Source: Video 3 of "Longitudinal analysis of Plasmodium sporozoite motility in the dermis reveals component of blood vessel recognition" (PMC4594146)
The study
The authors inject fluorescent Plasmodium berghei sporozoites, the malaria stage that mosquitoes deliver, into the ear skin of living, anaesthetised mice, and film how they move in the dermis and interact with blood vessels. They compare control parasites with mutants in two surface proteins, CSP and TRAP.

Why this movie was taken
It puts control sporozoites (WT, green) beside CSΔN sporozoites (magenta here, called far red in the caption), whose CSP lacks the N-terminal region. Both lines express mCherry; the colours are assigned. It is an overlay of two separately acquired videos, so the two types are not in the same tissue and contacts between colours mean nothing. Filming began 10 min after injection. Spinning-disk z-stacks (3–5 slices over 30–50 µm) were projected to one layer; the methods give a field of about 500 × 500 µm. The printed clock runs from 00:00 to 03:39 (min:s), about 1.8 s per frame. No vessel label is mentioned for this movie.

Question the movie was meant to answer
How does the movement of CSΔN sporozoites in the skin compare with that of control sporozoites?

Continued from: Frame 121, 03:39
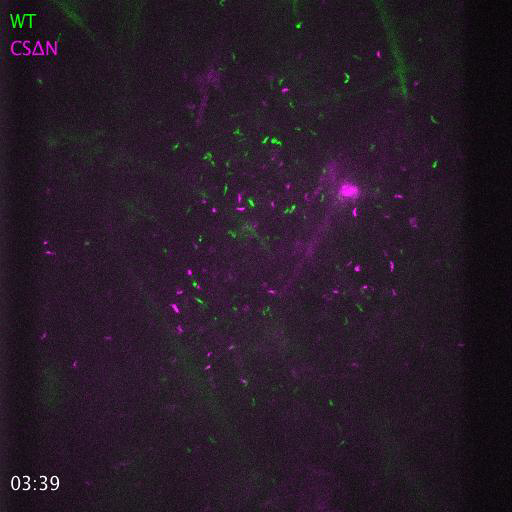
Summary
Sporozoites glide through the dermis, and this lets some reach the blood vessels that lead to the liver. From other work, an actin-myosin motor pulls adhesins rearward, so travel requires adhesions to form and release in cycles. Both lines were already dispersed at 00:00 and gliding by 00:05, commonly at 1–2 µm/s and at times above 3 µm/s. Paths often followed the cell's own curvature, and runs alternated with turning and arrest. A WT cell covered about 30 µm of path by 00:51, and others curved and slowed by 01:20. The fastest run was mutant: between 00:51 and 01:07 a CSΔN cell left its neighbour and went about 55 µm nearly straight at close to 4 µm/s. Another CSΔN cell ran about 40 µm by 01:36, stalled at 01:47 and moved again by 01:58. A third turned on one spot for over two minutes, then left at about 02:33 and glided some 100 µm. Other cells of both lines kept their places throughout. Lasting adhesion, trapping by matrix or death could each explain those. At 03:32–03:34 the WT view probably shifted in depth, so late WT appearances are unreliable.

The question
The movie answers this partly. CSΔN sporozoites clearly glide, turn and restart, and travelling cells of both lines have the same median speed, about 1.3 µm/s. What differs is how many travel. Among bright cells followed over 20-second windows up to 03:32, about 14% of CSΔN windows showed at least 12 µm of movement, against 26% of WT. About 62% and 54% stayed within 5 µm. About 17 CSΔN positions, against about 10 WT, stayed occupied for at least 85% of that time, with roughly 40 bright cells visible per frame in each line. This fits mutants that stick more often or for longer, as early exposure of an adhesive domain might cause. The evidence is modest: resampling the tissue gives ranges of 9–20% and 18–36%, and each line is one recording, in different tissue. The same measurement gives 19% for CSΔN in Video 5 and 34% for WT in Video 2, the same direction, and 10% for TRAP-VAL in Video 4. The WT half of Video 4 is this same recording. Entry into vessels cannot be judged here.

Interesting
1. Close neighbours of one line behave differently: one WT cell leaves while another stays (00:36–00:51), and CSΔN cells do likewise (00:51–01:07, 03:34–03:39). Each cell's adhesion or motor state may matter more than the wider tissue. Confidence in the behaviour is high, in the cause low. Imaging collagen together with the parasites, or a calcium reporter in them, would test this.

2. Coiling can be temporary: CSΔN rings and hooks open almost in place (02:15–02:33, 02:48–03:04), and a WT C-shaped cell unbends and advances (01:47–01:58). A curved, motile cell may circle in a matrix pocket or around a held adhesion. In other work sporozoites also switch to slow, circular movement near blood vessels (PMC10205706), and vessels are unlabelled here. Confidence is moderate, because tilting through depth could mimic coiling. Faster, finely spaced z-stacks with a vessel label would separate these.

3. Long confinement can end in a full-speed run. The CSΔN cell that turned within about 12 µm from about 00:11 to 02:33 then glided at 2 µm/s until about 03:22, so it had been active rather than dead. It passed a dim CSΔN neighbour on the way, so its identity is very likely but not certain. Release of a lasting adhesion, escape from a pocket, or leaving a vessel it had been probing could each explain this. Confidence in the event is high, in the cause low. Longer 3D tracking with a vessel label would test it.

